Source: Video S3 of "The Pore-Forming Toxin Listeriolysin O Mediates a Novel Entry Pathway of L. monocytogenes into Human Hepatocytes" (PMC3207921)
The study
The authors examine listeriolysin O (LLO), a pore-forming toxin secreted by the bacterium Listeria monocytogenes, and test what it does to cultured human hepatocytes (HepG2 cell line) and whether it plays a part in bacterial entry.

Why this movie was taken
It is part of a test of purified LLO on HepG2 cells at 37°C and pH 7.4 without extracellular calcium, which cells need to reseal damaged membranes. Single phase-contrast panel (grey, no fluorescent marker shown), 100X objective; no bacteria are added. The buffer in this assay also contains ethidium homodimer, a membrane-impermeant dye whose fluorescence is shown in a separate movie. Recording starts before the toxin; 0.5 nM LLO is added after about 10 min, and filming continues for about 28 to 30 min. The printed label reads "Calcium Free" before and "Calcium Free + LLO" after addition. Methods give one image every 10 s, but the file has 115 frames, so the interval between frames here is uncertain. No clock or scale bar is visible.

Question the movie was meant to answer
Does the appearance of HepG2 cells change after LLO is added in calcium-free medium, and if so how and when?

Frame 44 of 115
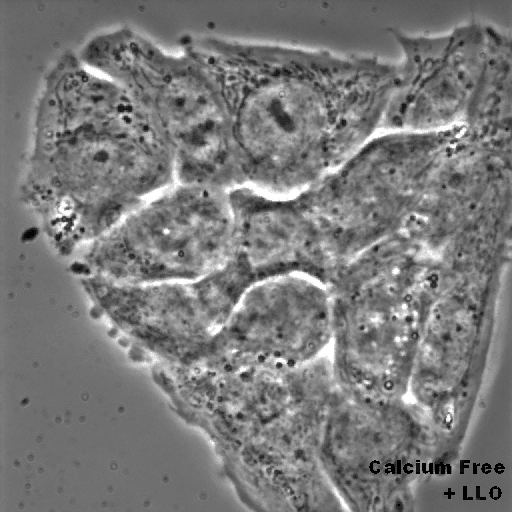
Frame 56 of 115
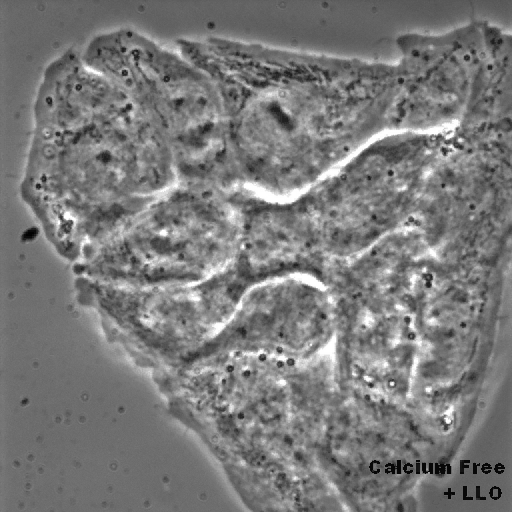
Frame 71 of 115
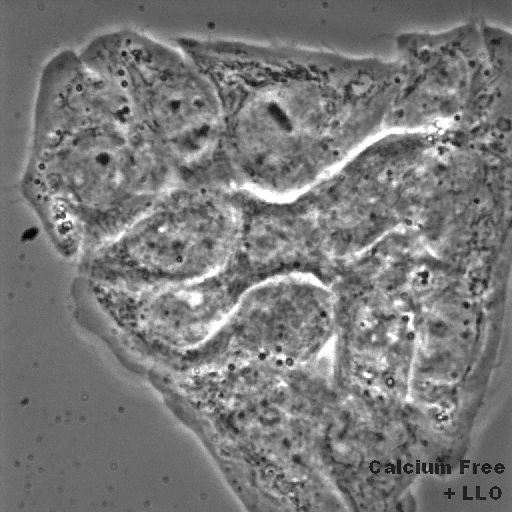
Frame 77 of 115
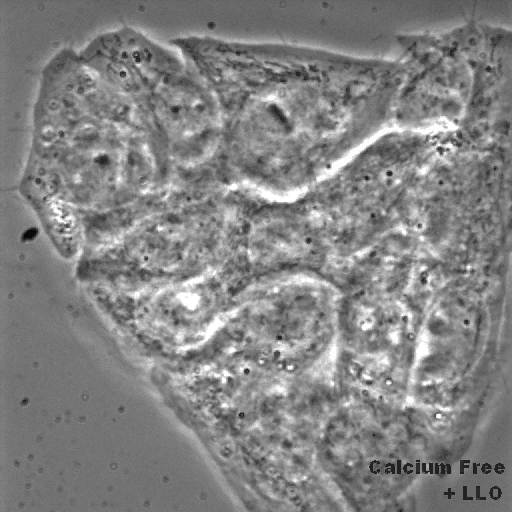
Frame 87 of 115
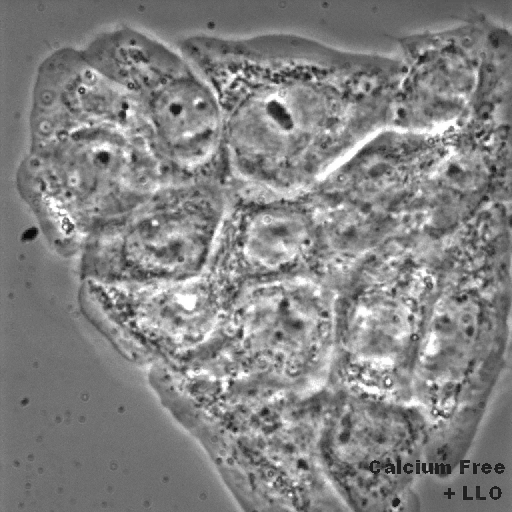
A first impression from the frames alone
The nucleolus becomes dark and compact, then shrinks beside a new bright patch, while other dark bodies persist. Frames show: the greyish elongated nucleolus of the large upper cell becomes darker and sharply bounded by about 59-92. From about 98 it shrinks to a small dark remnant with a bright patch at the same place by 105-115. In the cell just left of it, one dark nuclear body persists while a second site becomes bright from about 87. Established: nucleoli are dense condensates sensitive to ionic conditions. Inference: ion entry may first raise their contrast against a diluted nucleoplasm and later dissolve or rearrange them, with sites differing in threshold. Ethidium binding to nucleic acid, or a local rise or tilt of the nucleus, could contribute. The bright patch beside the shrinking body is not explained in the notes.

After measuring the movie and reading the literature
Nucleolus darkens after toxin; its shrinkage looks optical
After a pore-forming toxin is added, four nucleolus-like bodies in one field of liver cells stand out more darkly, but the later "shrinking" of one of them is probably optical, because the companion dye movie shows its outline unchanged where the phase image turns bright.

No focus stack, protein marker or refractive-index measurement exists for this field, so the causes below are inferred.

A nucleolus is the dense RNA- and protein-rich body of the nucleus. The reader saw one turn dark after listeriolysin O, then shrink beside a bright patch, and proposed ion-driven dilution followed by dissolution.

The description holds. In 4 of 4 nuclear bodies, in three cells of this one field, contrast rises above each body's pre-toxin maximum between frames 36 and 44, slightly earlier than reported. Part arrives in steps where focus was apparently reset. In the one toxin-free nucleolus measured (S1) contrast does not rise; one body in the dye-free toxin movie S5 darkens and fades. Against a clean story, toxin with calcium also gives a weaker rise: 1 of 1 body in S6, 2 of 3 in S7. Swelling with diluted nucleoplasm remains the simplest cause, but focus or cell shape may contribute.

Shrinkage is seen in 1 of 4 bodies. Between frames 92 and 112 its dark area falls from 419 to 116 pixels. The companion fluorescence movie films the same field, and there the dye-labelled nucleolus keeps a half-maximum area of about 300-370 pixels. If only the dark body had held dye, blurred by 1-5 pixels, the area would have dropped to 84-160 pixels. At frame 108, 139 of its pixels lie under the bright patch, against 1 at frame 92. So the patch lies over a persisting nucleolus. The fall starts at a refocus-like jump, and granules of the same cell lose sharpness while two neighbouring bodies do not. An optical change is most likely. Two measurements are less tidy: the fluorescent edge does not blur steadily, and a stricter threshold dips to 152 pixels at frame 108 before recovering. Ethidium reports nucleic acid, so loss of protein is not excluded.

Site-specific thresholds are not needed. The upper-left nucleolus takes up dye earlier yet stays dark, so dye binding alone does not make a nucleolus fade; the apparent fall of the middle cell's right body depends on the background ring.

The paper prints this field in Fig. 5C, including the black nucleolus and the later remnant; its text speaks of swelling, lysis and dye entry, and Fig. S6 shows uptake curves only. The nearest study I opened, tomography of HeLa nucleoli, already reports different osmotic responses of nucleolus and nucleoplasm.

Verdict: observation confirmed; dilution plausible but untested; dissolution not supported in the one case available. What is left as new is small: early nucleolar darkening, before dye is measurable in the main nucleolus (about frame 85), in one field.

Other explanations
Dissolution or ion-driven rearrangement, about 10-15%. For: phase density is lost in the pixels; 60% dye area dips at 108. Against: dye outline constant, peak rises from 22 to 104, simulated loss would be visible. Loss of protein with nucleic acid left behind is not excluded.
Ethidium binding causes the late change, about 5%. For: fluorescence rises over the same frames. Against: the upper-left nucleolus is labelled earlier (22 at 85, 91 at 98) and stays dark (1 of 1); a body in S5 fades without dye.
Ethidium causes the darkening, under 5%. Against: bodies darken by frames 36-44, nucleolar dye signal is first measurable at about 84-86 in the main nucleus. Weak entry below the 8-bit display is not excluded.
Darkening is mainly refocusing or cell shape, about 25%. For: four refocus-like steps; weaker rise with calcium. Against: all 4 bodies exceed pre-toxin maxima over several focus positions.
Something bright sliding over the nucleolus, about 5-10%. For: patch advances from one side. Against: no separate outline seen.

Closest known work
Nearest opened: PMC6679011 (passages read), tomography of HeLa nucleoli: nucleolus less sensitive to hyperosmotic stress than nucleoplasm and cytoplasm; refractive index of all compartments falls in mildly hypotonic medium, with a small volume increase. Same: nucleolar visibility depends on density differences that change with cell state. Different: no toxin, no lysis, quantitative index.
PMC11169520 (passages read): holographic microscopy of nucleoli; warns that optical artefacts prevent quantitative thickness from conventional phase contrast. Different: drugs and optogenetics.
PMC3207921 (source, passages read): pictures the same nucleolus in Fig. 5C without comment.
PMC6215411, PMC3705283 (search entries only): responses to LLO and related toxins.
Left as new: the description and timing of darkening in 4 bodies of one field, and the paired dye evidence for 1 nucleolus. Nine searches found no report of it; weak evidence of absence.

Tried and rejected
Fixed specks as drift and focus reference: the same black speck sits at nearly the same pixel in S1, S3 and S6, so it is optical dirt; the zero shift of a check is not used. A large box caught the nuclear edge and was replaced; the upper-left centre in a check was wrong and replaced in a check. Camera-offset estimate in fluorescence was unreliable; alignment was judged at frame 92 (338 of 355 px coincide). Apparent shrinkage of the middle-right body in a check, in both dark and dye area (20 to 11 px), vanished with a local background ring (dark 62 to 58, dye 32 to 33 px), so I no longer use it as a second case. Earlier by-eye claim that calcium movies show no darkening was wrong: measured, they show a weaker rise. Saturation 0.3-0.7% of phase pixels in sampled frames.

